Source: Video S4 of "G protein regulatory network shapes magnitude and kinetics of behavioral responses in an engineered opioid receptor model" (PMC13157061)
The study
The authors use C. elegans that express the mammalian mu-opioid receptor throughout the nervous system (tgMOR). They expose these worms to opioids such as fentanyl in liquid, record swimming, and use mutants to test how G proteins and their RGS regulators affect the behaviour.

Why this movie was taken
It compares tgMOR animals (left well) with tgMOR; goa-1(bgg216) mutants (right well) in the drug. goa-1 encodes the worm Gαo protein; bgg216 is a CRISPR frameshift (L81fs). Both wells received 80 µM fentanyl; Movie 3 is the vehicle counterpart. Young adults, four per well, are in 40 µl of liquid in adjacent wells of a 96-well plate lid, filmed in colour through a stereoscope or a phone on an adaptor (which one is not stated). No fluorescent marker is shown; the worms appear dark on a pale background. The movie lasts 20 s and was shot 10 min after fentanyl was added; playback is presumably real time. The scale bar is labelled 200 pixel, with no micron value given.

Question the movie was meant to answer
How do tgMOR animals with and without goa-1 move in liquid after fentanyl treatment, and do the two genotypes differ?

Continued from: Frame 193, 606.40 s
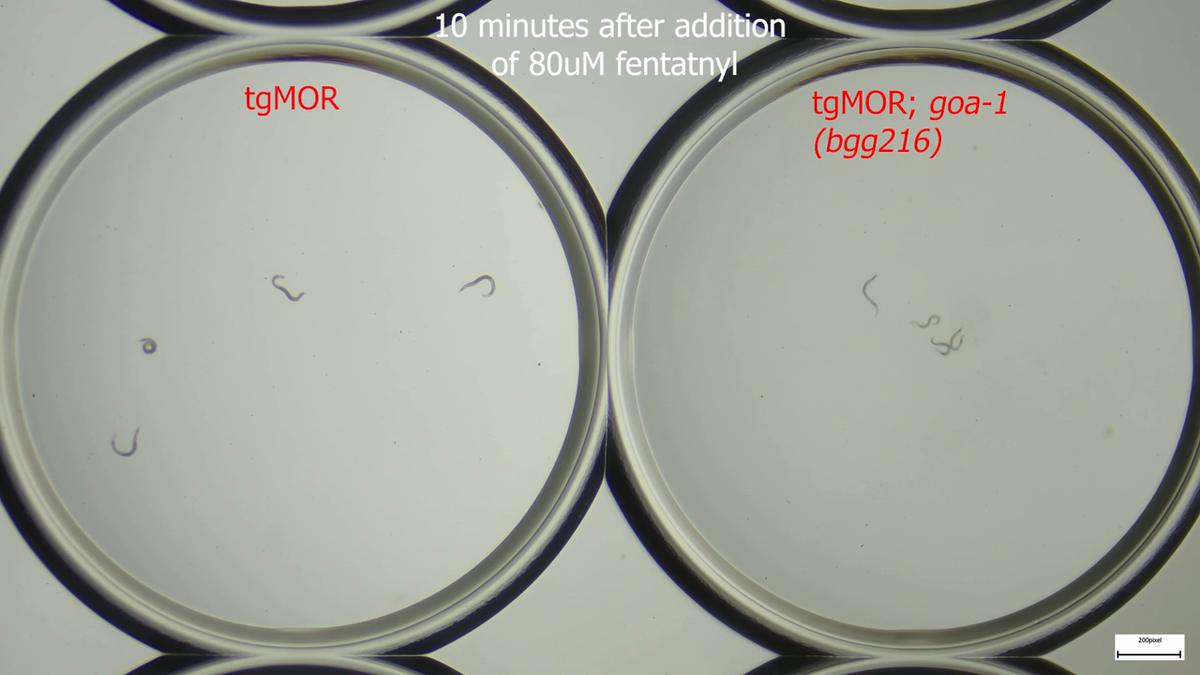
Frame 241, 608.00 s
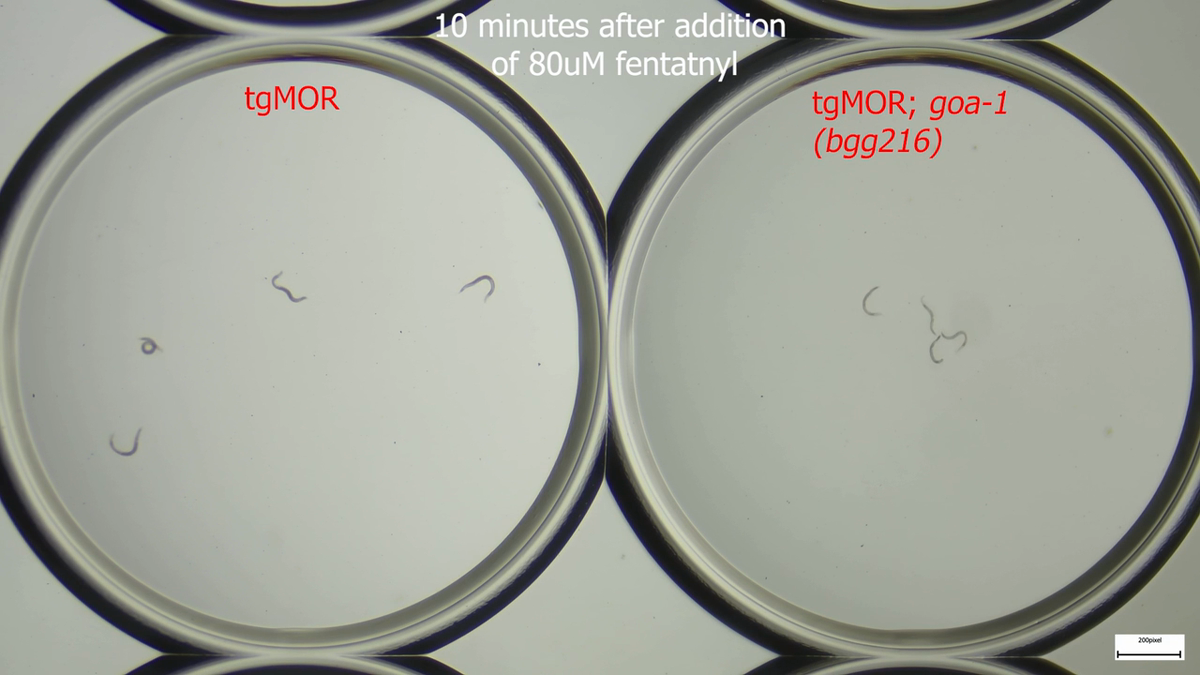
Several tgMOR bends now relax slowly. The ringed worm's loop widens and one end pokes out, most clearly in the last 0.3 s. It remains coiled, with no bend toward the other side, so this is partial loosening rather than a stroke. Its inner muscle is therefore probably held by continuing drive or tone that can fall, not locked irreversibly. The arched worm, after curling its hooked end tightest near 607 s, opens it again by about 60°, and the S-shaped worm unbends its curled end by about 45°. The U-shaped worm also eases slightly. These animals contract and relax over seconds, without restoring a dorsal-ventral rhythm.

The goa-1 mutants keep swimming. The isolated worm returns to similar C-shapes about every 0.9 s, so its rhythm is not visibly running down in fentanyl. One clustered mutant curls one end into a tight loop, keeps it for about a second until 607.5 s, then unwinds to a long shallow wave within about 0.5 s. Both genotypes can coil, but this mutant releases and re-bends within a second or so, consistent with Gαo mediating much of the suppression, though raised baseline excitation remains an alternative.

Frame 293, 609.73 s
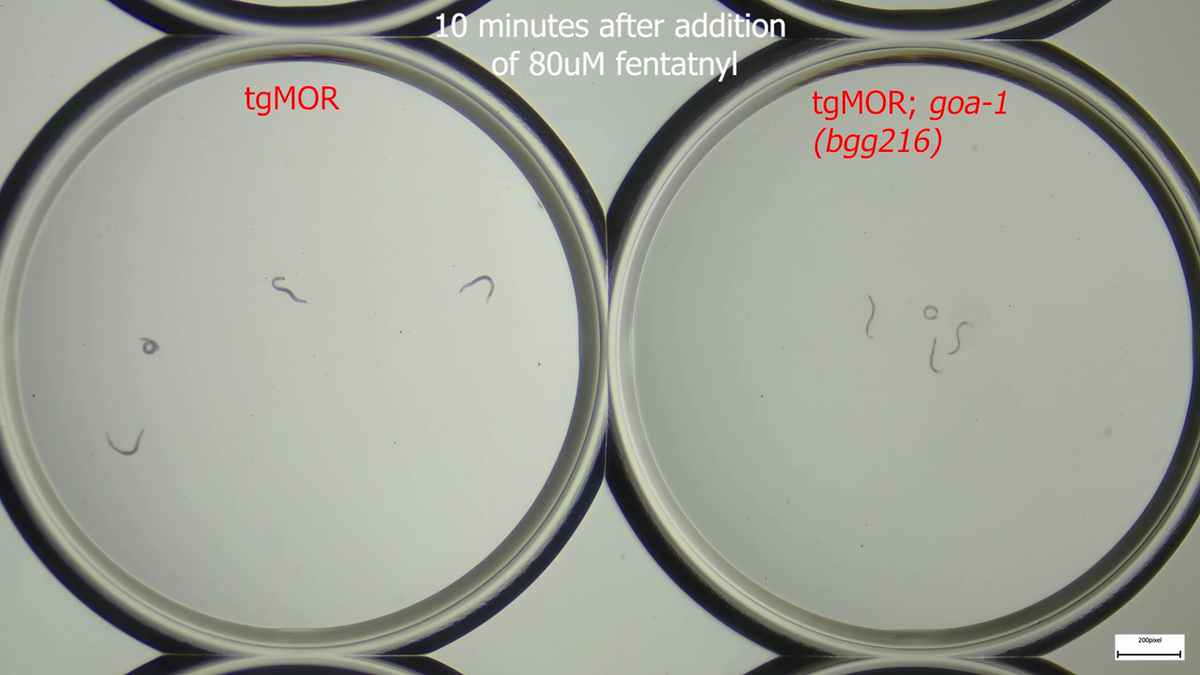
The goa-1 mutants keep swimming under fentanyl, each at its own pace, and tight coiling interrupts two of them. The isolated worm cycles about every 0.9 s. Within the cluster, the right-hand animal curls one end into a tight loop at about 608.3-608.7 s, then breaks into fast strokes of about 0.73 s, while the lowest one takes about 1.1 s per cycle. Separate tempos in one well suggest each animal's own rhythm generator sets its pace. The cluster now separates while these two keep bending, so contact was not sustaining them. The upper one moves through opposite bends, then curls into a near ring by 609.2 s, closes it and is still coiled at 609.7 s. Strong one-sided excitation probably outlasts a stroke here. In other work, goa-1 mutants on agar also coil tightly and stay so (PMC8947233), so this need not involve the drug.

The tgMOR animals show only slow changes: the U widens, and the S-shaped worm curls one end further. The ringed worm stays coiled, so its loosening has not become release. Residual muscle tone changes, but none produces a full alternating stroke.

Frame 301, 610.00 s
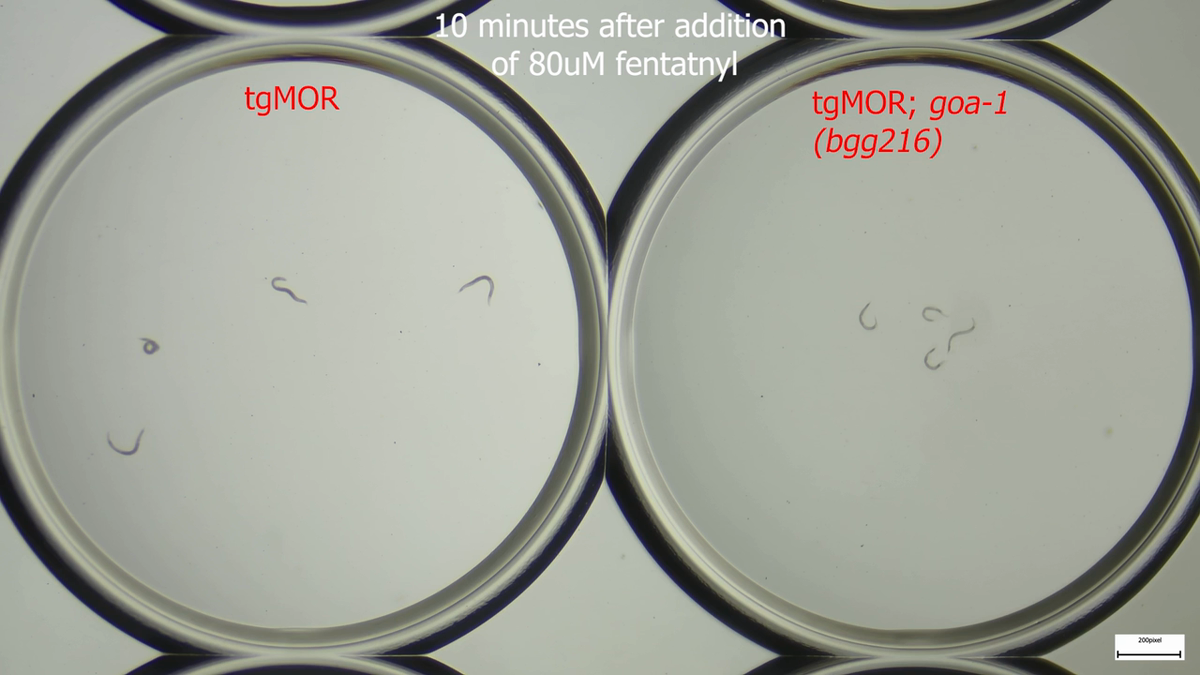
The coiled goa-1 mutant lets go, so its coil was a prolonged bend rather than a lasting lock. It stays closed until about 609.83 s, roughly 0.6 s after it curled, then one end springs out within about 0.15 s, leaving an open arch. The arch still curves the same way, so the inner muscle has at least partly relaxed but the opposite stroke has not yet formed. GABAergic inhibition of that muscle or a fall in its cholinergic drive could produce this, with elastic recoil of the cuticle helping.

The isolated mutant and the lowest clustered one fold from shallow curves into deep C-shapes, while the remaining one unfolds its S into a longer, shallower wave. Motor circuits in all four therefore remain active under fentanyl.

The tgMOR worms do not visibly change. Their ring has stayed coiled for 10 s with only partial loosening. A tgMOR worm in the paper's vehicle movie also coils repeatedly, but it keeps sweeping its free end out and recoiling, so it is the stillness of this coil, not coiling itself, that goes with the drug.

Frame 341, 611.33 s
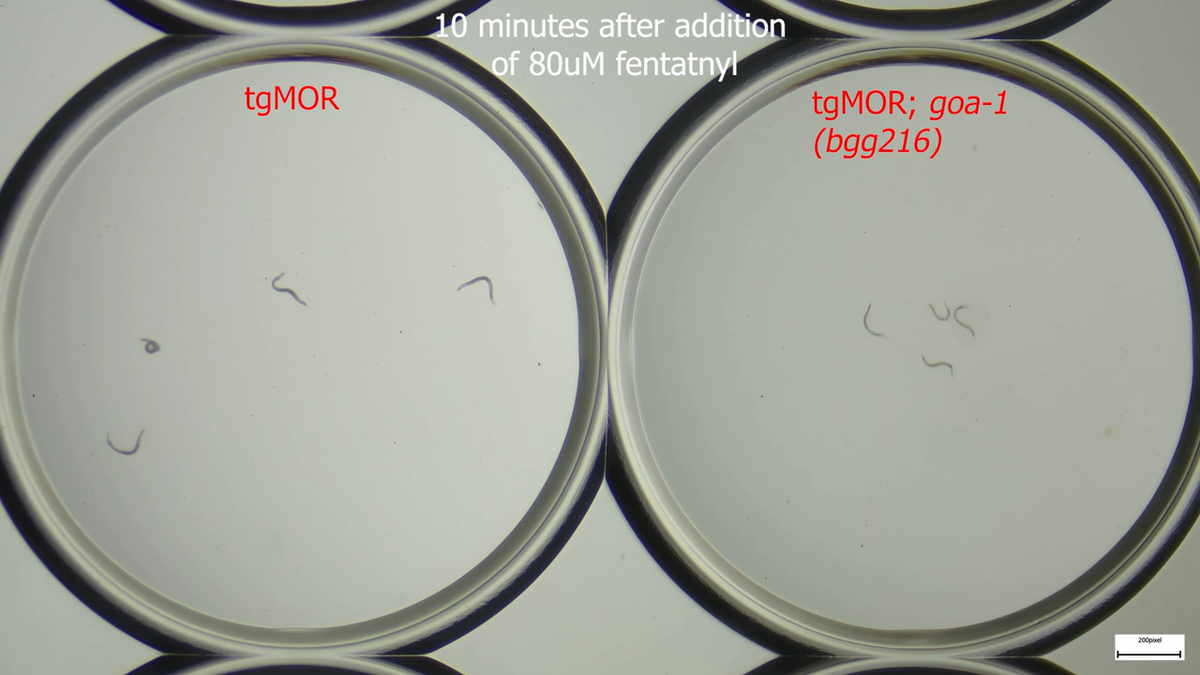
The formerly coiled goa-1 mutant rejoins the swimming rhythm almost at once, so its long bend only interrupted the pattern generator. It goes from its open arch through an S to the opposite U by about 610.4 s, re-forms the arch at 610.9 s and reaches the U again at 611.33 s, a cycle near 0.9 s. Its two cluster neighbours also keep cycling, the right-hand one about every 0.75-0.8 s and the lower one about every 0.95 s. Dorsal-ventral switching therefore resumes at a normal swimming pace after a stall.

The isolated mutant slows instead: it holds its C for about 0.4 s, reverses by 610.9 s and is only now re-forming it, so this cycle lasts roughly 1.3 s, as one earlier cycle did. Most of its cycles last about 0.9 s, and prolonged one-sided contraction again seems to set the delay.

Among tgMOR worms, the S-shaped animal opens its hooked end by about 50°. The others barely change, and the ring remains coiled, consistent with slowly varying muscle tone without alternating drive.

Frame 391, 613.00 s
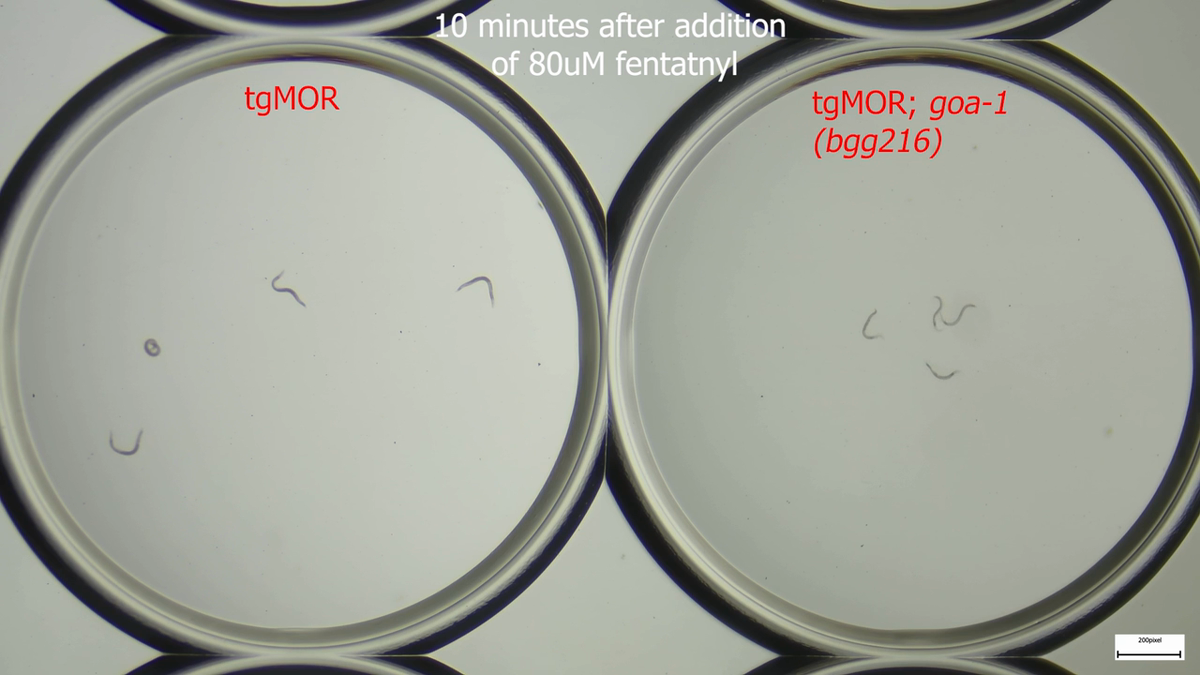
The isolated goa-1 mutant changes the direction of its swimming wave, probably switching from forward to backward movement. Until about 612.5 s its bends run along the body from the same leading end, and it has travelled nearly two body lengths toward that end. At about 612.6 s the opposite end curls first, the bend runs the other way, and the animal begins to drift back. In other work, A-class motor neurons drive backward movement (PMC5780044) and goa-1 mutants on agar reverse often (PMC8947233). Mutants in the paper's vehicle movie do the same, so the switch probably reflects genotype, and its command circuit still works in fentanyl.

One clustered mutant stalls again: it curls into a near ring by 611.9 s, stays coiled through 612.73 s, then opens into an S by 613.0 s. Strong one-sided excitation, probably with delayed cross-inhibition, may intermittently hold this animal. Its right-hand neighbour meanwhile cycles about every 0.8 s and the lower mutant about every 1.0 s.

Among tgMOR animals, the ring opens into an oval at about 612.4-612.5 s and draws in its free end, yet remains coiled. The U-shaped worm flexes one end by about 45° near 612.3 s and reopens it. The other two barely change.

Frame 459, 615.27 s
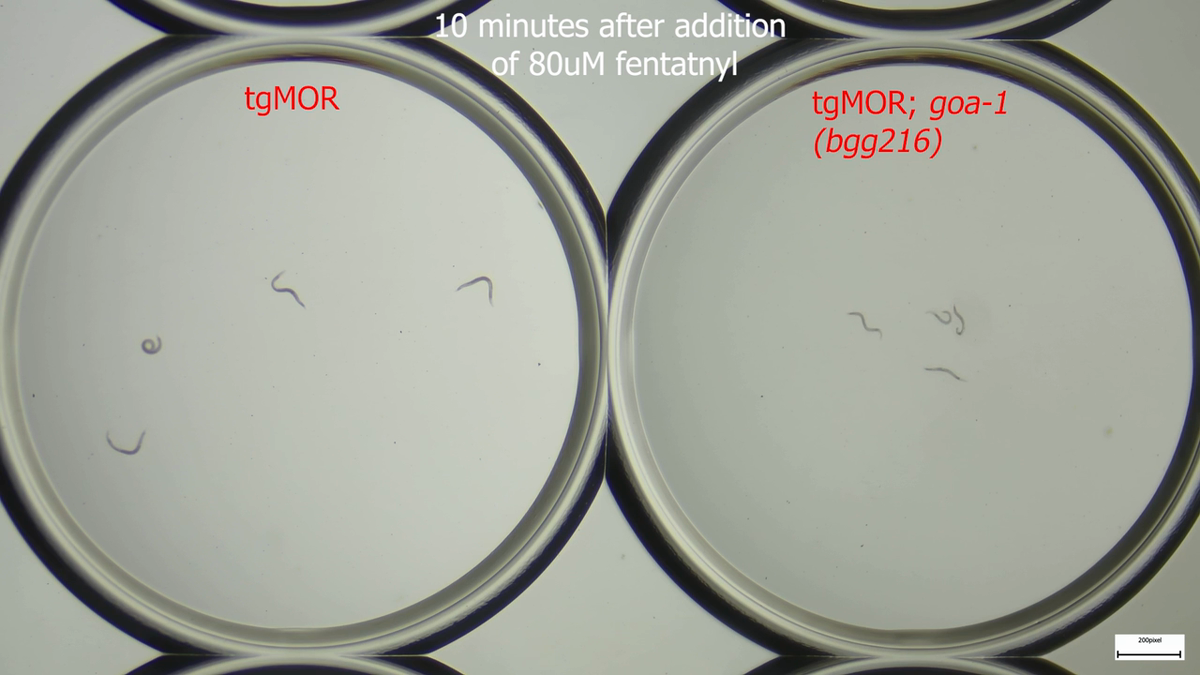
The isolated goa-1 mutant keeps its wave running from the opposite end, in an uneven backward-like gait. Its bends are about half again as sharp as before, so successive body regions bend in opposite directions as S-shapes and a tight terminal loop, and it drifts back toward where it came from. Deep bends travelling in this direction also appear in goa-1 mutants in the paper's vehicle movie, so this is probably the mutant's reversal posture rather than a drug-induced loss of coordination.

One clustered mutant falls into a coil for the third time. It swings from an S through a C, is a closed ring by 613.9 s, stays so through about 615.07 s and has opened into a hooked U by 615.27 s. Its coils begin roughly 2-3 s apart, with swimming between them, so the circuit probably flips between alternation and prolonged one-sided drive. Lost Gαo restraint could favour this, but it could also be a peculiarity of this animal. The touching neighbour keeps re-bending. The lower mutant goes from U to arch and back in about 1.1 s, then becomes nearly straight.

The ringed tgMOR worm has extended one end by about 614.5 s but stays coiled. The U-shaped worm opens slightly and closes again; the other two barely change.

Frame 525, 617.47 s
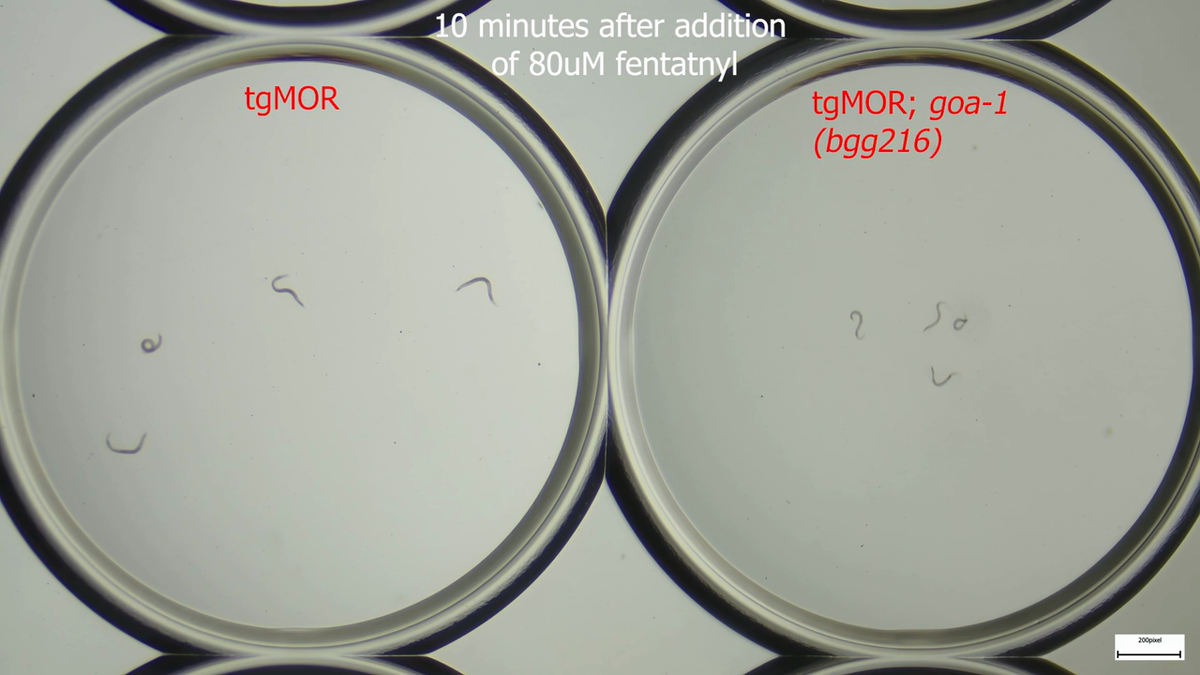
The lower goa-1 mutant pauses and then restarts, showing a second kind of interruption besides coiling. Its nearly straight pose, begun about a second earlier, persists until about 616.5 s, a pause of some 2 s. It then forms an arch by 616.8 s and bends to the opposite side by about 617.35 s. A straight pose suggests weak or balanced drive to dorsal and ventral muscle, unlike a coil's one-sided contraction. This could be a spontaneous quiescent bout or residual opioid inhibition independent of GOA-1. Stillness alone therefore does not separate the genotypes; how soon alternation returns does.

The isolated mutant again switches wave direction: after a brief return to its first direction and a shallow wave, its bends run backward from about 616 s through tight S-shapes to a near loop, then reopen. Of the touching pair, which now separates, one keeps re-bending while the other curls one end by 616.7 s and becomes a compact ring by 617.47 s.

Among tgMOR worms, the ringed animal shifts its free end late but stays coiled; the others barely change and none strokes.

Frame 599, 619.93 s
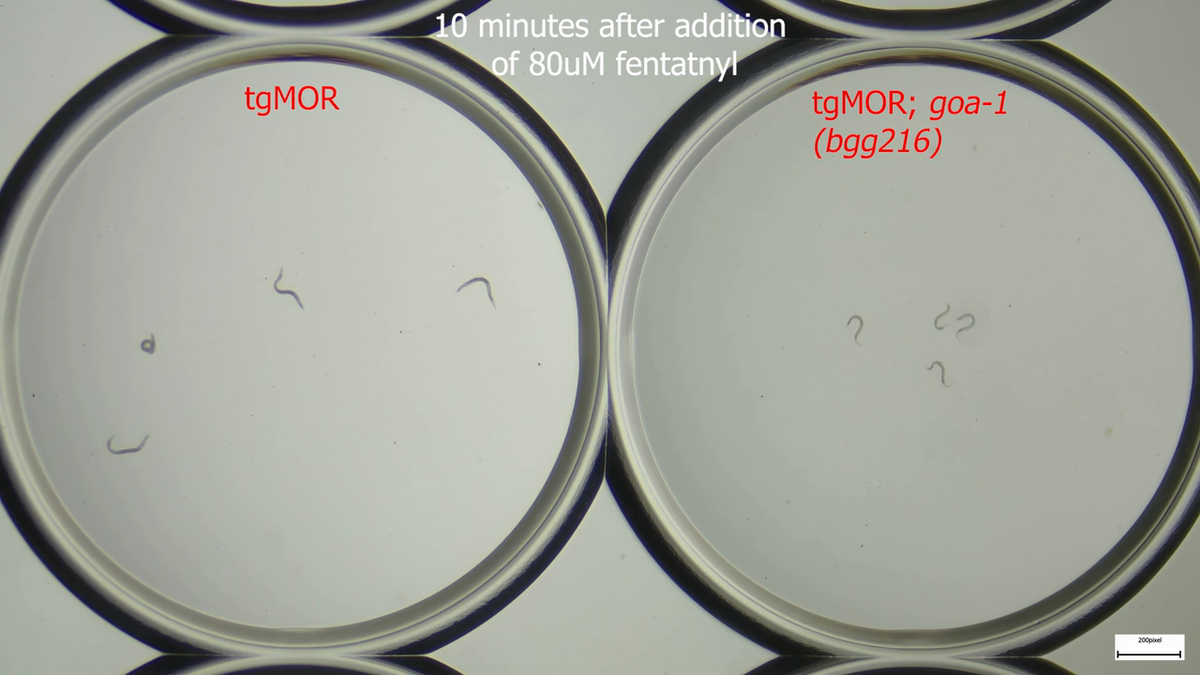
Tight coiling now involves a second goa-1 mutant for longer than a stroke, so my suggestion that it might be peculiar to one animal weakens. In the pair, the right-hand mutant stays coiled through 617.87 s, loosens by 618.30 s and extends into a long wave by 618.70 s, then bends into a hook by 619.93 s. Its neighbour, judged by position because they nearly touch, goes from S to ring by 618.70 s and is opening by 619.10 s. A goa-1 mutant in the paper's vehicle movie also coils for about a second, so coiling probably reflects lost Gαo restraint rather than fentanyl, with contact perhaps contributing. The lower mutant keeps re-bending, while the isolated one slackens to nearly straight, then hooks again.

Among tgMOR worms, the S-shaped animal unhooks one end by 619.53 s, the ring draws in its free end, and the U curls one end slightly further; the arched worm barely changes. Over 20 s, fentanyl leaves these animals posture and slow end bends but little rhythm, whereas goa-1 mutants repeatedly resume alternation. In vehicle both genotypes swim, so the tgMOR deficit goes with the drug. This supports Gαo-dependent suppression, though raised mutant excitation could still offset inhibition arriving another way.

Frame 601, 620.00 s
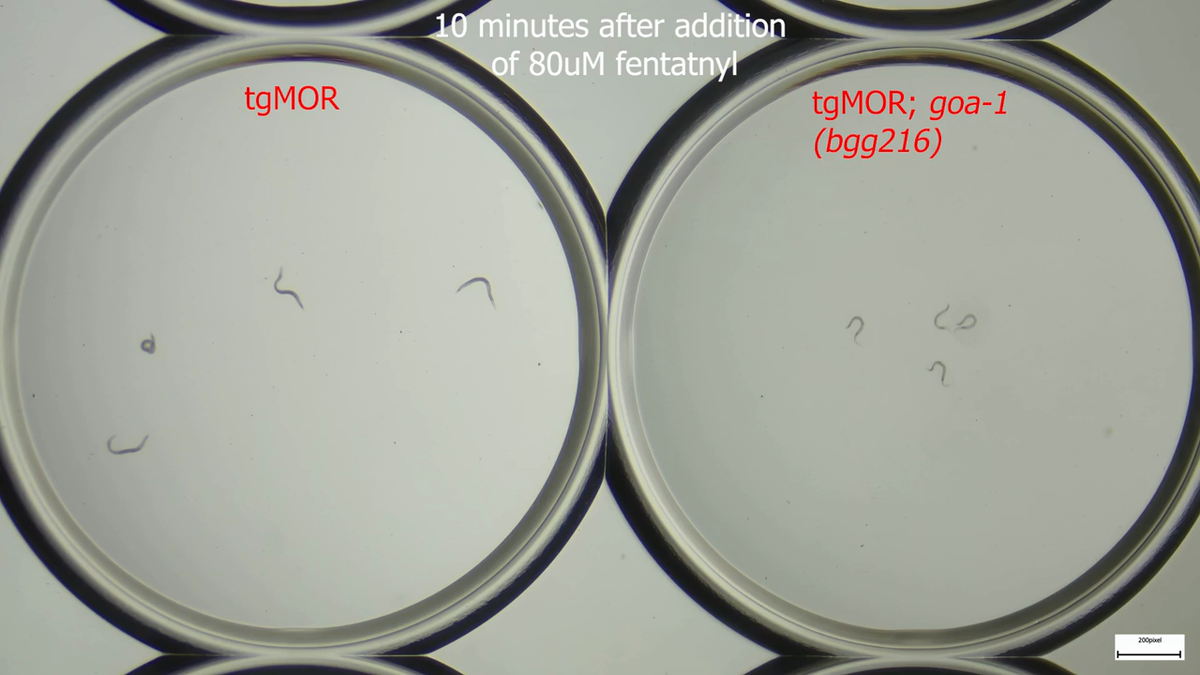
The two paired goa-1 mutants are still mid-bend as the movie ends, 20 s after it began. In just 0.07 s, the right-hand animal closes its hook into a near loop, while its neighbour's curled upper end straightens, turning its S-like hook into a simpler C. Their muscles are therefore still being driven, or released, quickly under fentanyl. The loop probably reflects rising one-sided contraction, but the movie stops before showing whether it becomes another prolonged coil or just a deep stroke. The isolated and lower mutants barely change; over so short a time, that fits a hold between fast switches as well as a pause.

The tgMOR worms do not visibly change, but 0.07 s adds little to their 20 s record of sparse, slow bending. The genotype difference lies in sustained alternation. Both genotypes swim in the paper's vehicle movie, so the difference depends on fentanyl; assigning it to opioid signalling through Gαo rather than to generally raised excitation would still need a rescue or epistasis test.

